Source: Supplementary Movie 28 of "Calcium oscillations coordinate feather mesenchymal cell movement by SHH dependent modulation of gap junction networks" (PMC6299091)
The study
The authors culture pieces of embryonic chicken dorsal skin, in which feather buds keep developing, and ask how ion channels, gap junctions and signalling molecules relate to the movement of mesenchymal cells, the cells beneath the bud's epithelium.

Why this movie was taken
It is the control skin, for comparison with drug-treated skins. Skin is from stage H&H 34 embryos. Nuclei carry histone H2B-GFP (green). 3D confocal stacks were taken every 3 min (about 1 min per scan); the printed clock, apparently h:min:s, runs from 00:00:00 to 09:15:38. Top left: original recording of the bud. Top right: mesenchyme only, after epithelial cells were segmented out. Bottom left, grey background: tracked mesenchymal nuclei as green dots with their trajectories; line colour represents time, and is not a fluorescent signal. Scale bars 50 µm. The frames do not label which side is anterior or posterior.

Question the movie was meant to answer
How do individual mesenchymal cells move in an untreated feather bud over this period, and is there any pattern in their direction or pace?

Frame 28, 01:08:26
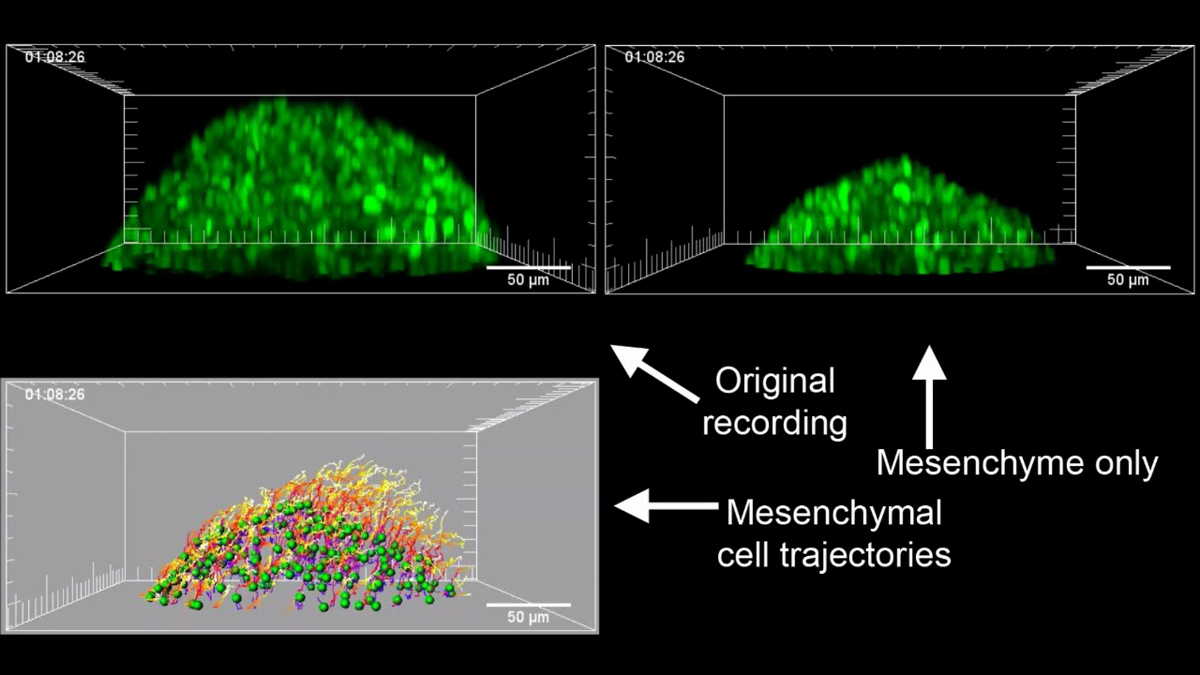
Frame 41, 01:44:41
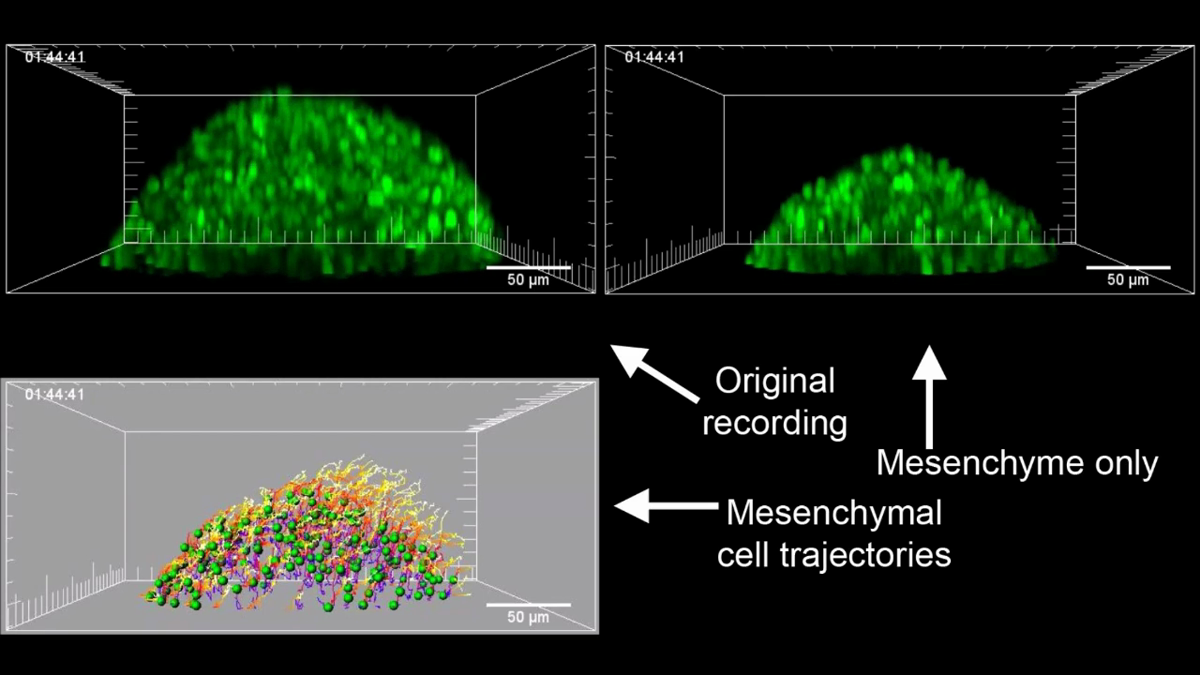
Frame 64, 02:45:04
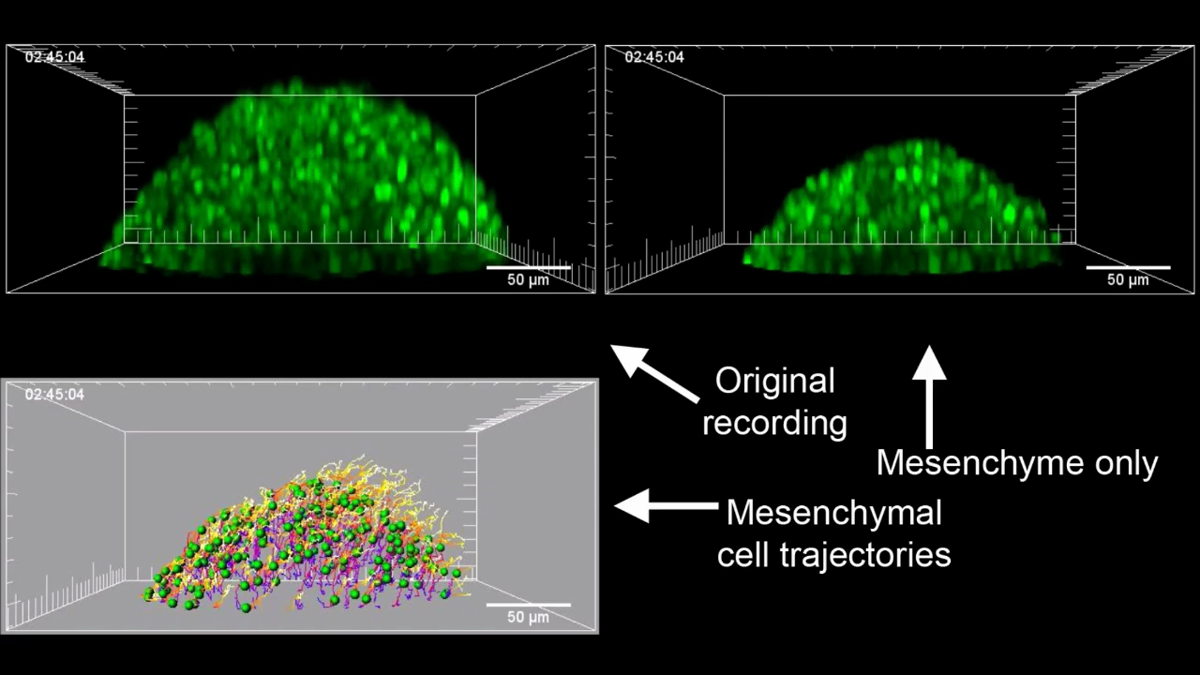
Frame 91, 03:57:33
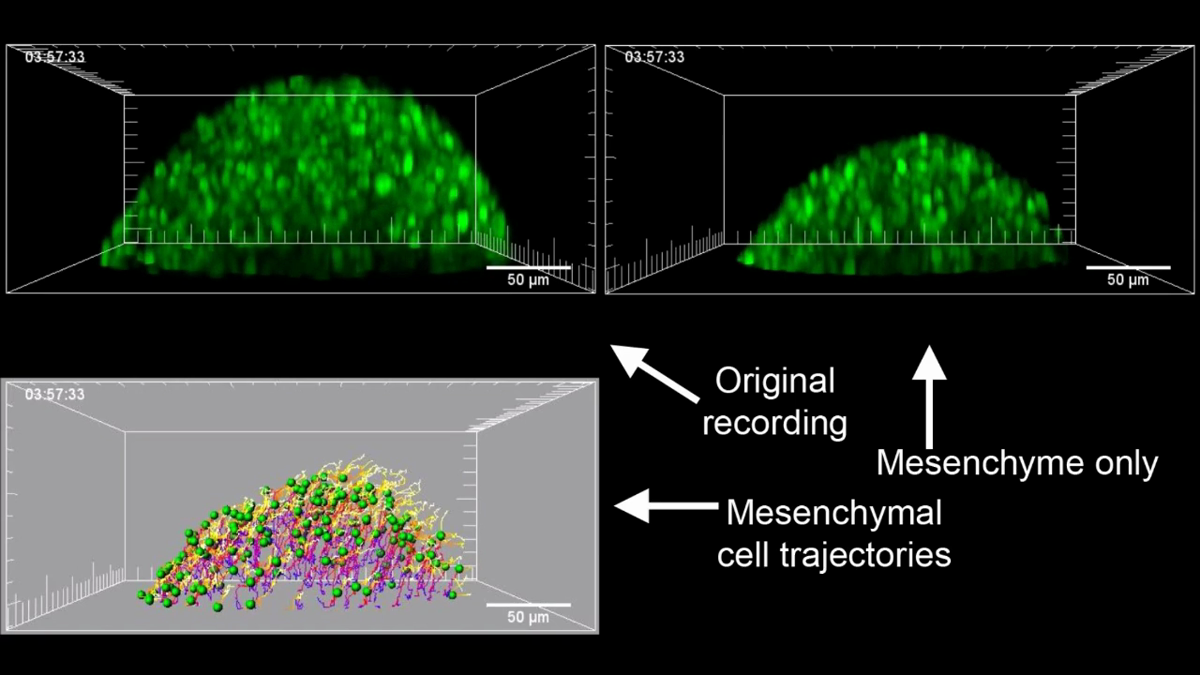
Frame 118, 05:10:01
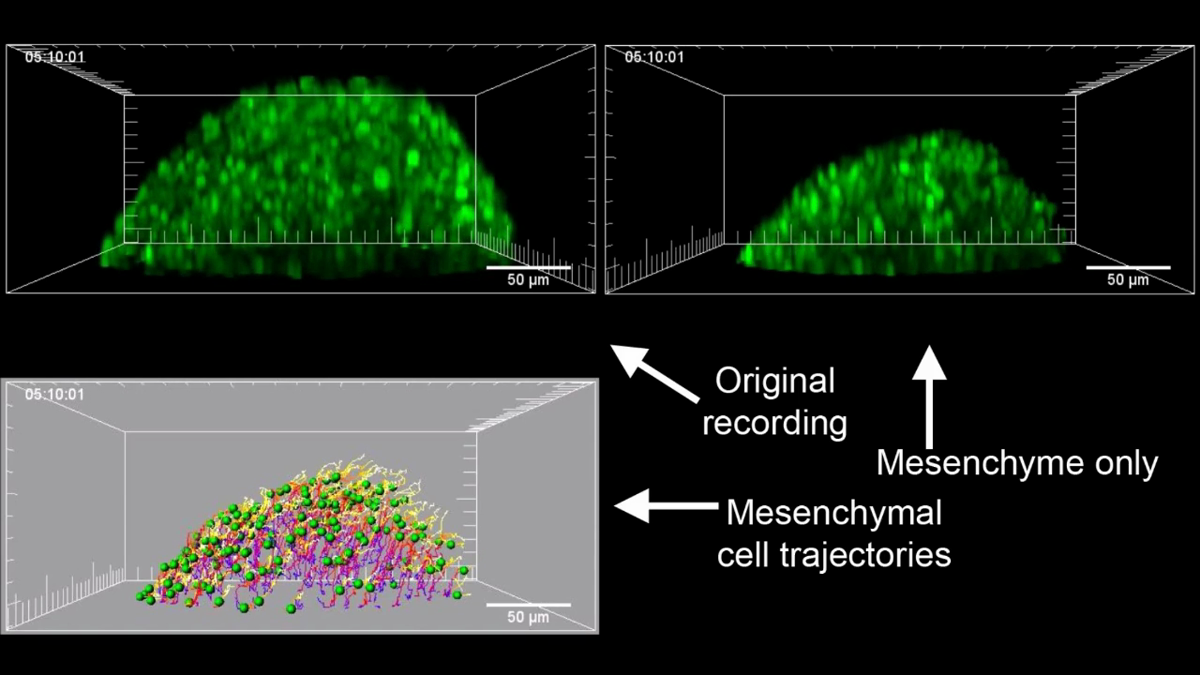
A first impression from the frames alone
Population-wide switches between climbing and tilting, suggesting two separable motions. Seen, from the notes and dot positions: a fast climb to about 02:25, near-arrest of climbing around 04:00-05:10 with more sideways movement, then both together around 07:35-08:45. The trajectories show the order in space: early segments run mostly upright and later ones lean. Inference: outward extension and sideways tilt may be driven by different mechanisms (for example growth or pressure versus a guided, coupled migration), or a resisted tip may buckle sideways. Shared timing could also mean tissue-wide calcium or electrical coupling, which this movie does not record. The notes raise this already; its value is as a test against drug-treated skins: one motion might be lost without the other.

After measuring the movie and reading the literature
Feather-bud cells stop climbing but keep drifting sideways
In one cultured feather bud the cells climb quickly for about two hours and then nearly stop rising while they keep drifting sideways at much the same speed, and most of this pattern is already stated or plotted in the paper and may partly come from the tissue shifting under the microscope.

A feather bud has to grow outwards and also lean towards the tail. The first reader suggested that the mesenchymal cells of the control bud alternate between these motions: they climb, stop and tilt, then do both. If so, outgrowth and tilt might have separate engines.

The decisive tests cannot be made here. There is one control bud, no still reference between buds, and no calcium signal. Cause is therefore untested.

What is seen is a changing climb. Cells rise at 5.9 µm/h (0.8-2.4 h), slow gradually to 0.6 µm/h (4-5.2 h), and rise at 2.3 µm/h late. Of cells followed for 1.2 h, 35 of 38 rose more than 2 µm in the climb, 19 of 55 in the pause and 29 of 48 in the restart. The pause is therefore incomplete.

The sideways part of the claim fails. To the right, 31 of 38 moved more than 1 µm in the climb and 44 of 55 in the pause; the difference in mean speed is 0.33 µm/h (-0.92 to 1.10). Later tracks lean mainly because climbing has faded. Lateral speed is not perfectly constant, being lowest at 2.4-4 h (p=0.05).

Much of the movement is common to the whole mesenchyme. Relative to the anterior foot, only the early climb and early tilt stand out clearly. The late vertical restart vanishes, and sideways motion at 4-6.4 h is equal in foot and rest; late sideways motion exceeds the foot in two of four foot choices. Weak shear at 5-6 h speaks for some real tilting then. Sudden steps shared by most cells show whole-sample shifts. The foot is living tissue, so its subtraction may remove real growth. The flat epithelial top after about 3 h most likely marks the scan ceiling, though contact is not excluded.

Of four drug-treated buds, one (Nifedipine) pauses and restarts vertically, two climb and stop, and one (PMA) never climbs steadily. None replicates the control.

The paper already says that control cells move up and back 'in a pulsatile manner' with halts, and Fig. 6b plots the rise, plateau and second rise. It also reports that Nifedipine and Carbenoxolone reduce posterior movement while upward movement continues, which is the test the reader proposed. Supplementary Fig. 10a could not be displayed. A later study shows a horizontal-to-vertical switch at an earlier stage.

What is left is small: in this bud the halt is mainly vertical. I score it low.

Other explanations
1. Mainly sample or focus movement (0.22). For: shared jumps; late restart equal in foot and rest; 4-6.4 h sideways motion equal in foot and rest. Against: foot-relative early climb above zero in 4 of 4 foot choices; bud shape changes.
2. Two mechanisms that switch in time, as the reader proposed (0.10). For: climb falls while sideways motion persists; some shear at 5-6 h. Against: no sideways increase between climb and arrest, and foot-relative sideways motion is largest in the climb.
3. Resisted tip that buckles (0.05). For: epithelial apex flattens at about 2.8-3.5 h, near the slow-down; cells away from the foot fall behind it at 4-5.2 h. Against: the flat top sits at a fixed height and widens while the mesenchymal apex lies well below it and rises later, which fits cropping by the scan ceiling; the skin lay on an insert under 1.8 ml medium. Contact is not excluded.
4. Tissue-wide calcium pacing of halts (0.03). No calcium in this movie; the authors say combined imaging was technically difficult. Nifedipine, reported to dampen oscillations, still pauses and restarts.

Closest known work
PMC6299091 (source; opened) is nearest: reports the halts, plots the Z plateau and restart, and separates upward from posterior motion by drugs. Left as new: only the statement that, in this one bud, the halt is mainly vertical while average posterior speed shows no detectable change.
PMC13226717 (EMBO J 2026; passages opened): E7 chick skin explants, dermal cells switch from horizontal to vertical movement during bud protrusion (n=3). Same: changing balance of horizontal and vertical flow. Differs: earlier stage, opposite order, linked to a softened epidermis.
PMC8214094 (iScience 2021; passages opened): restates that with calcium channel or gap junction drugs cells moved up without A-P alignment. Differs: no time course.
Li et al. 2013, cited for earlier cell tracking, was not found and not opened.

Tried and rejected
Silhouette height with a low threshold failed because the drawn box was included; repeated with a higher threshold. Block correlation at the original-panel apex was not used: near-zero vertical motion with box line and clipped top inside. A lateral switch was tested by rank test (p=0.93) and block bootstrap: no difference between climb and arrest. Half-hour vertical and lateral speeds do not correlate from 1 h on (rho=0.25, p=0.35). My first wording that 'nearly all of the tilt' is shared was too wide: it holds at 4-6.4 h, but late foot-relative sideways motion is above zero in 2 of 4 foot choices. Tilted perspective of the view is not corrected. Cells lost by the linker are not counted (38-55 followed of about 90-100 detected).

